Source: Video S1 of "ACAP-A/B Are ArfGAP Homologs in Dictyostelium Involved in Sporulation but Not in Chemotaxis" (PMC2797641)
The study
The authors identify one Arf and two ArfGAPs of the ACAP type in Dictyostelium, test their biochemistry, and disrupt both ACAP genes to ask what they do in growth, development, the actin cytoskeleton and cell movement.

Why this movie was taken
It is the wild-type (AX2) reference for the micropipette assay; companion movies show the double mutant. Starved cells were given pulses of cAMP every 6 min for 5–6 h to make them chemotaxis-competent, then plated in a glass-bottomed chamber. A glass micropipette filled with 1 µM cAMP, entering from the right with its tip near the middle of the field, supplies a point source of attractant. Single panel, transmitted light, no fluorescent marker. The caption gives one frame every 20 s, played at 15 frames/s (300x real time); the Methods say every 10 s, so the interval is uncertain. No clock or scale bar is printed.

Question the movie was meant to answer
How do wild-type cells behave, in shape, movement and arrangement relative to each other, when exposed to a point source of cAMP?

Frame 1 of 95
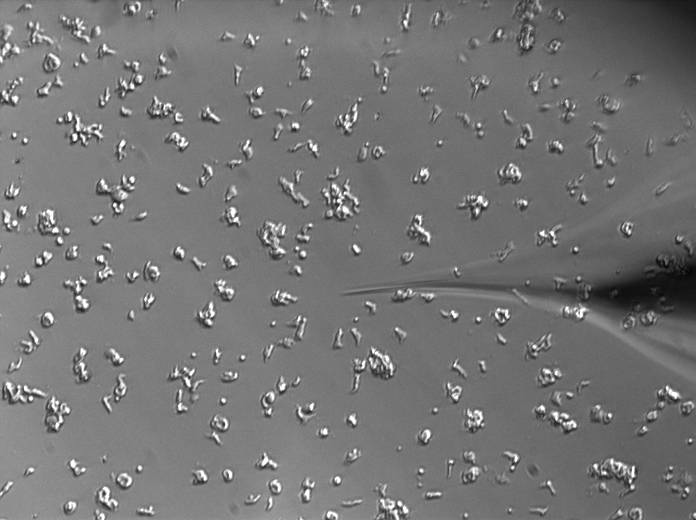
These starved AX2 amoebae are poised for chemotaxis but not yet organised by the needle. From other work, hours of cAMP pulses switch on the aggregation genes, including the receptor cAR1, adenylyl cyclase ACA and adhesion proteins. A cell in a gradient activates more receptors on its up-gradient side; G protein and Ras signalling then drives actin assembly into a leading pseudopod there, while myosin II contracts the rear and sides. Stimulated cells also make and secrete cAMP themselves, so the signal is relayed outward and followers line up head to tail in streams. The micropipette replaces the natural aggregation centre with a fixed source, testing whether cells polarise, crawl to it and stream. ArfGAPs switch off Arf GTPases, which link membrane traffic and actin, so this wild-type response is the baseline for judging the ACAP mutant.

Now the population is spread over the whole glass, with no ring of cells at the tip and no streams. Rounded cells sit among elongated ones whose long axes point in many directions, so some cells are already polarised but share no heading. Many cells adhere in small clumps, probably formed during the pulsing in suspension. A single frame cannot show whether any are moving.

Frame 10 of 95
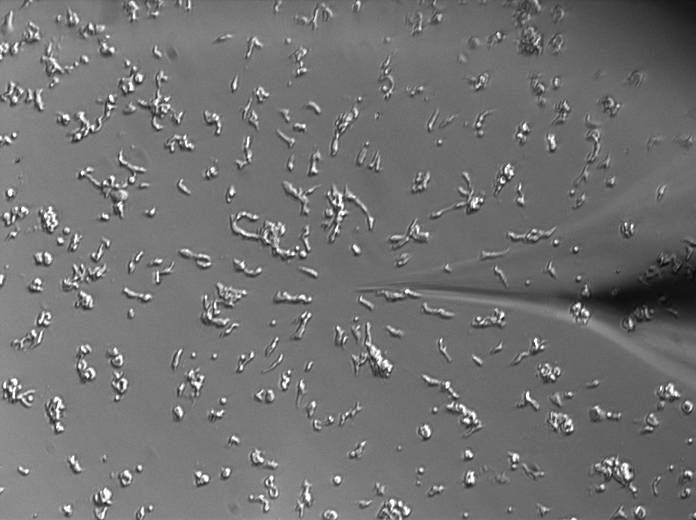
The cells have read the cAMP gradient and are turning its direction into body polarity. Around the tip, many rounded or randomly oriented cells have become elongated, with long axes that now roughly converge on the needle from all sides, as expected if Ras and actin activity concentrate up-gradient while myosin II restrains the rear and flanks. Reorientation comes before gathering: within nine frames (1.5–3 min) most cells have moved only a little and no ring has formed at the tip.

Clumps are loosening too. Those above, below and beside the tip send out arms of cells, several pointing at it, and short head-to-tail files appear. To the upper left of the tip, a compact group unfolds into two curved arms, and the lower one reaches the rear of the clump that lies between it and the needle. Contact adhesion probably holds these files together, perhaps with cAMP relay, which is not visible here.

The response is uneven: many distant cells stay rounded or clumped, probably because the gradient there is shallow. Farther to the upper left, one clump sends an arm away from the needle, so local signals or neighbour contacts may compete with it.

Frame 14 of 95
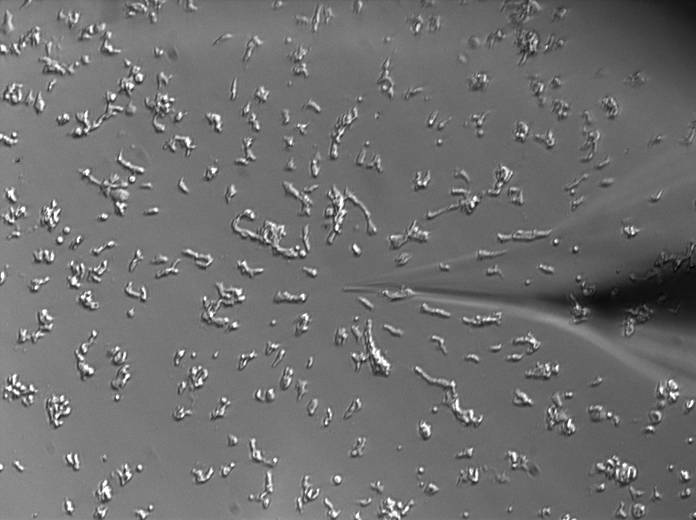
The cells check their advance before they gather. Just after the last note, inward progress around the tip almost stops for about three frames (30–60 s), and several elongated cells below and left of the tip shorten or round up; by now most are creeping inward again. The needle tip shifted leftward by up to about half a cell length at the same time, so cells may be re-aiming to a changed gradient. A brief contraction to a pulse of cAMP would look similar, and cAMP is not visible.

Below the shaft the slowing is mildest and the response becomes clearer. There, clumps that were compact spread into elongated groups pointing toward the tip, and some single cells swing from steep angles to lie along that line, which fits new pseudopods forming up-gradient while old fronts retract. The clump farther below catches the short file ahead of it, and the joined file lengthens as its front advances toward the source, so a few cells appear to lead while adhesion keeps the rest attached.

No cells have collected at the tip. Not every contact holds: in a loose chain below and left of the tip, touching cells have drawn apart into single cells.

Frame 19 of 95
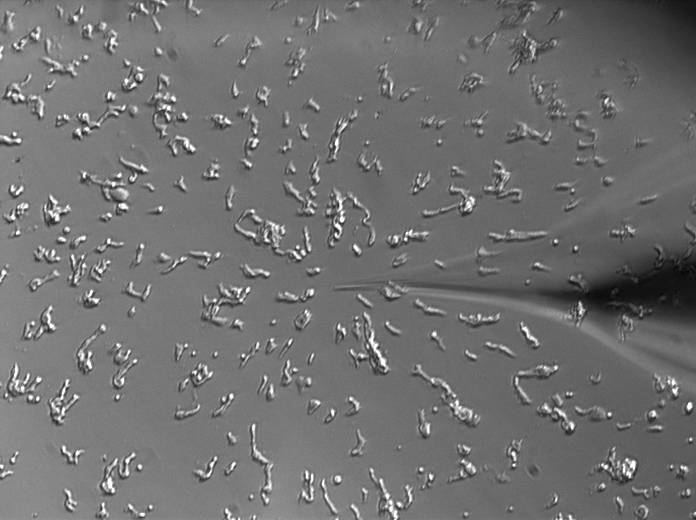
The cells are now linking end to end, and the response reaches farther from the needle. Below the shaft, two short cells that lay apart meet and form one file. Nearby, a single cell stretches until it touches the front of a neighbouring group, making a bent file. Such joining fits cells following cAMP released from a neighbour's rear, with adhesion then holding the contact, but chance meeting of cells with a shared heading could do the same.

Far to the lower left, clumps that were compact put out arms, several angled up toward the source, and below the tip separate pieces join into a long file. Cyclic AMP may have spread that far by diffusion, by relay or both; no wave of shape change separates them.

Steering still outpaces travel, with no cells gathered at the tip. Above and left of it, the free upper arm of the two-armed group curls inward and reaches the clump ahead, so both arms now meet that clump's rear. This closes a loop, but the fronts face the clump and the needle beyond it, as expected if these cells are following the clump inward.

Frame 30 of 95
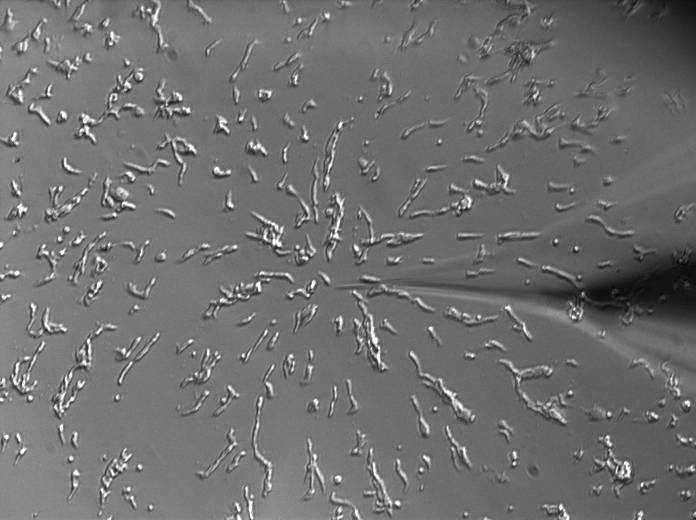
The cells are now organising into streams, as separate cells and loosened clumps join into files that radiate from the needle. Left of the tip, an elongated cell and the clump behind it link into one curved file heading for the source. Below the shaft, neighbours join nose to tail, and the long file farther below advances its front while its rear barely moves. That stretching fits actin-driven pull by leaders on followers held by adhesion; cAMP released from cell rears may help recruit them, but a shared heading would also bring cells together.

Some misalignments are being resolved. The loop above and left of the tip opens as its two arms part at their rears, leaving two straight tails behind the clump, both aimed inward. Below and right of the tip, a file's forked front becomes a single front, probably as the better-aligned protrusion wins.

Single cells edge closer, but no mass has formed at the tip after another 2–4 min. Many upper-left cells remain clumped and poorly aligned, consistent with a weaker signal there.

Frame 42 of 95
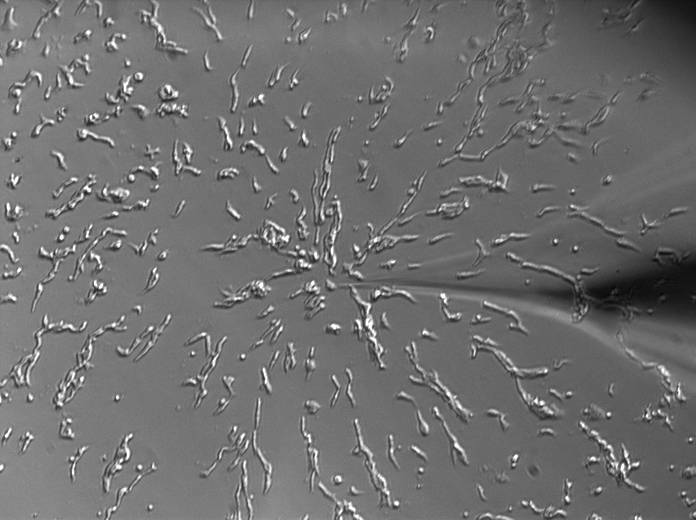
The streams are now carrying cells to the needle, and the first small gathering forms there. Cells near the tip slow for a few frames soon after the last note, then move inward about half again as fast as before. Left of the tip, the clump above feeds an arm of cells into this group, while an elongated pair catches up with the clump's rear. Above the tip, parallel files close up side to side and push their fronts toward the source.

Recruitment also reaches outward. In the upper right, clumps become long files running toward the tip, and a compact lower-right clump draws out with its front toward the needle. Relayed cAMP could explain joining at this distance, but diffusion from the needle remains possible.

Adhesion between cells is strong enough to form files yet reversible. The curved file left of the tip links to the central group, then its front cells separate from the bulky clump behind, probably because they pull ahead faster than it follows.

A hooked group farther up and left closes into a loop and then reopens, so headings still compete there, where the signal is probably weaker.

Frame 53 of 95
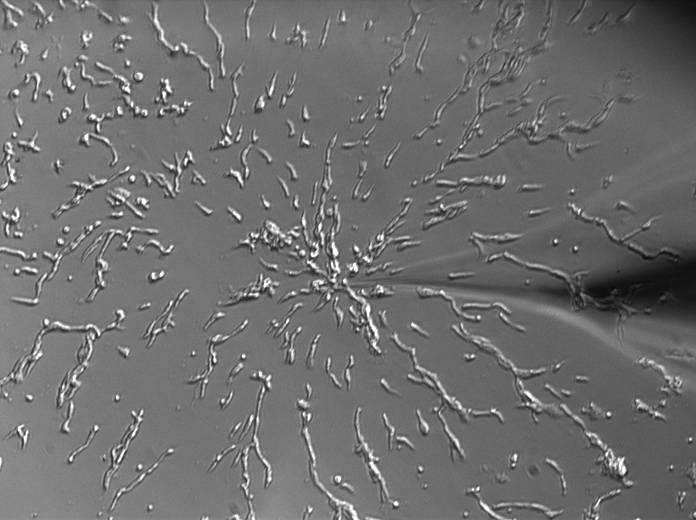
The cells are now building a converging stream network, and the group at the tip becomes a compact hub. Files from above and below connect to it, and single cells fill gaps between them. From the clump above and left of the tip, an elongated cell pulls free and crawls toward the hub, while the clump's trailing arm draws in and its bulk barely moves. Probably a polarised cell escapes adhesion more easily than the whole mass can advance.

Farther out, files merge into longer, branched streams. Below the shaft, a file joins the lower-right clump's chain; below and left of the tip, neighbouring files form a tree; at far left, one file meets its neighbour's side. Cyclic AMP released by cells ahead would explain these side junctions, with adhesion keeping them, but converging headings could also produce them.

Long files from the upper left edge advance inward, yet clumps nearby form crooked chains without a common heading, so guidance there remains weak or mixed.

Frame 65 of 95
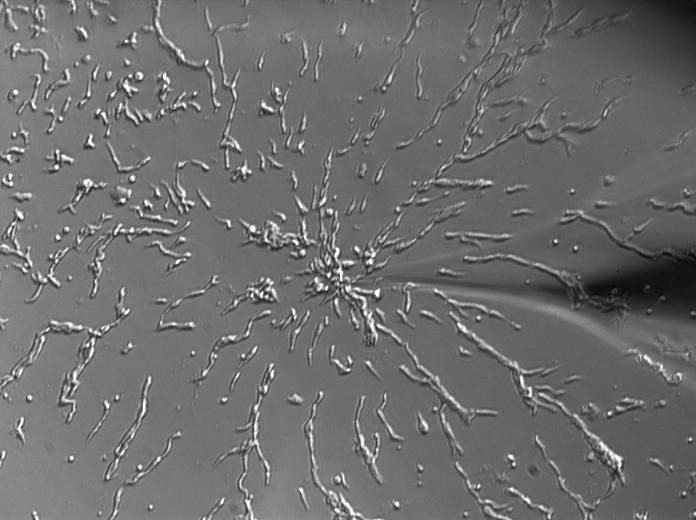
The streams now feed the hub directly, so the rosette of cells around the tip thickens. The long upper-right stream advances and meets files ahead of it, giving a nearly continuous route inward, and the main stream below the shaft brings its front up to the hub's trailing arm.

The clump above and left of the tip acts as a secondary collecting point. Its front cells bridge to the hub, then the link thins, while a single cell behind crawls up and attaches to its rear. Cells in the clump probably secrete cAMP that attracts followers, but it also lies on their path to the needle. The clump below it stays compact and nearly still, so mutual adhesion may be holding its cells back.

Files also join farther out: one from the upper edge catches the file ahead. Left of the tip, a side-by-side pair opens into a V, one arm reaching inward while their rears stay attached. The far upper left remains disordered.

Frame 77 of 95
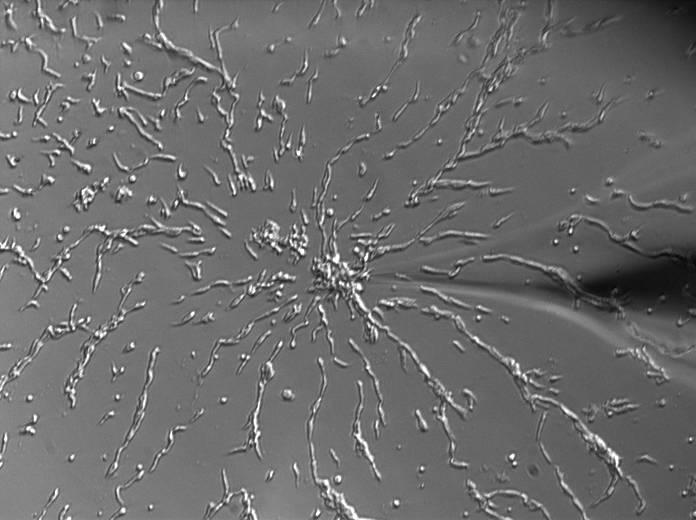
The far and previously stuck cells are now being recruited. The compact clump left of the hub, which I took to be held back by adhesion, opens into slender parallel cells and short files aimed at the tip, while a file from farther left crawls up behind it. Polarisation probably now outweighs mutual adhesion; a stronger local cAMP signal could be the reason, but is not visible.

The clump above it does the opposite: it stays bulky, splits into two compact masses and remains short of the hub.

Guidance also improves in the upper left, where clumps loosen into elongated cells and several neighbouring files share an inward heading. Two streams there merge side to side into a Y whose front advances. Relay or continued diffusion could explain this reach.

Above the tip, separate files link into one long stream entering the hub. The upper-right route instead opens a gap, probably because its front cells outran their followers, so streams remain breakable.

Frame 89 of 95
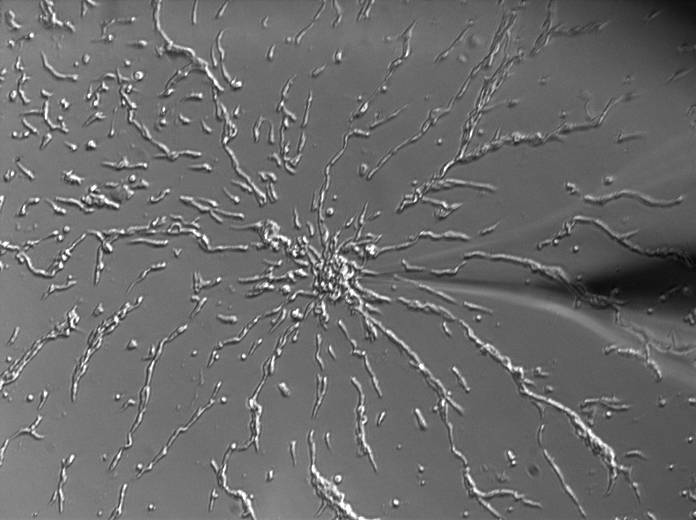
The hub now absorbs its neighbours. The clump above and left of it, which last fell short, pushes cells across the gap and joins the hub, so it was delayed rather than trapped. Around the tip, single cells and short files pack in like spokes, their long axes still converging, as expected if the needle remains the strongest signal.

The left stream, whose front had ended well short, becomes continuous with elongated cells ahead and nearly reaches that clump. Farther up and left, two files join head to tail into one long inward file, while the merged stream advances its front. Cells around a once-compact clump at far left now lie mostly along the hub's direction. Relay through nearby streams could sharpen guidance here, though continued diffusion remains possible.

Adhesion still yields: directly below the hub, a long file breaks into pieces as its leading cells move ahead of a bulkier rear. The upper-right gap persists, its front barely advancing, and the far upper-left corner stays disordered.

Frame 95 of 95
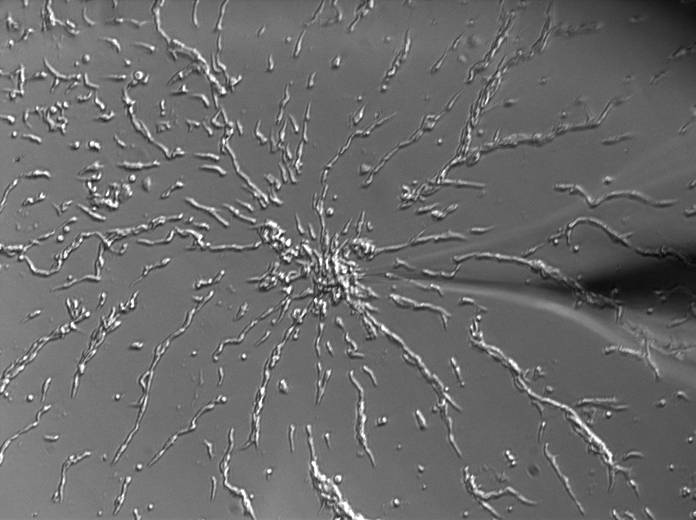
The hub is still drawing cells in, but its supply lines are breaking as they deliver. The left stream closes its remaining gap and docks on the hub's attached clump. Behind its front, the stream divides into two overlapping strands, probably because leading cells pull ahead faster than followers. The stream nearest the shaft on its lower side snaps within a single frame, leaving a short front section near the tip, and the new front behind the break bunches and bends instead of following. The neighbouring stream, which feeds the hub's trailing arm, stays connected there but loses cells from its rear, and files above the hub also separate or thin. Head-to-tail adhesion thus seems to yield to crawling force, although most cells on both sides of a break keep their inward heading and can rejoin.

The far-left clump bunches up again, so the alignment noted there last time did not last; cell contacts or mixed local signals may be competing with a weak gradient. The upper-right front stays stalled and rounded.

By the end, these wild-type cells have polarised, crawled toward cAMP and formed streams that keep breaking and re-forming. Relay probably helps, but the movie cannot separate it from the needle's own gradient.

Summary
Pulsed AX2 amoebae sense a cAMP gradient through surface receptors. In other work, these direct actin-driven pseudopods up-gradient while myosin II restrains the rear, and cells relay the signal by secreting cAMP, which head-to-tail streaming requires (PMC5445419). Times here assume 10–20 s per frame.

At the start, cells and loose clumps lay scattered without a shared heading. By frame 10 (1.5–3 min) many near the needle had elongated toward it. Inward movement near the tip then paused for about three frames while some cells shortened, as the needle shifted slightly. By frame 19 (3–6 min) cells were joining end to end, though few had travelled far. After a second short lull around frames 31–35 they moved in faster, and by frame 42 (about 7–14 min) radial files surrounded the tip and a small group had formed there. By frame 77 (about 13–25 min) it was a compact hub fed by long, branched streams. By frame 95 (about 16–31 min) a neighbouring clump had joined the hub, while several streams broke and others joined. Orientation therefore came first, then linking, then gathering. The far upper left stayed poorly aligned.

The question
The movie answers this clearly for shape, heading and arrangement. Wild-type cells elongate toward the source, crawl to it singly or in files, and follow one another head to tail in streams that converge on a hub. Frames 1 and 19 show the change in polarity, frame 42 the radial files, and frames 77 and 95 the hub and streams. Movement is only partly answered: direction is plain, but the uncertain interval and missing scale prevent true speeds, and dense files hide individual tracks. Relay is not shown directly, because no signal reports cAMP. Nor can this movie alone show what the ACAP proteins do; that needs the mutant movies.

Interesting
1. The upper-right stream's front stalls short of the hub from frame 77 to 95 and becomes bulkier. It may be turning into a secondary signalling centre, or its front cells may have lost polarity. I am unsure. Imaging a cAMP FRET sensor, or moving the needle closer, could separate these.

2. Streams break while most cells on both sides keep their inward heading, though behind the break nearest the shaft the new front bunches and bends. The breaks are clear; that leaders' traction exceeds adhesion is a moderately confident inference, and loss of polarity in the follower is an alternative. Traction force microscopy, and comparison with cells lacking the adhesion proteins CsaA or TgrC1, would test it.

3. A few small, round, isolated bodies, such as one above and right of the tip, appear in nearly the same place in frames 1 through 95. They could be living cells that never became responsive, dead cells or debris; my confidence that they are live cells is low. A viability dye, with a reporter for cAR1 expression, would decide.

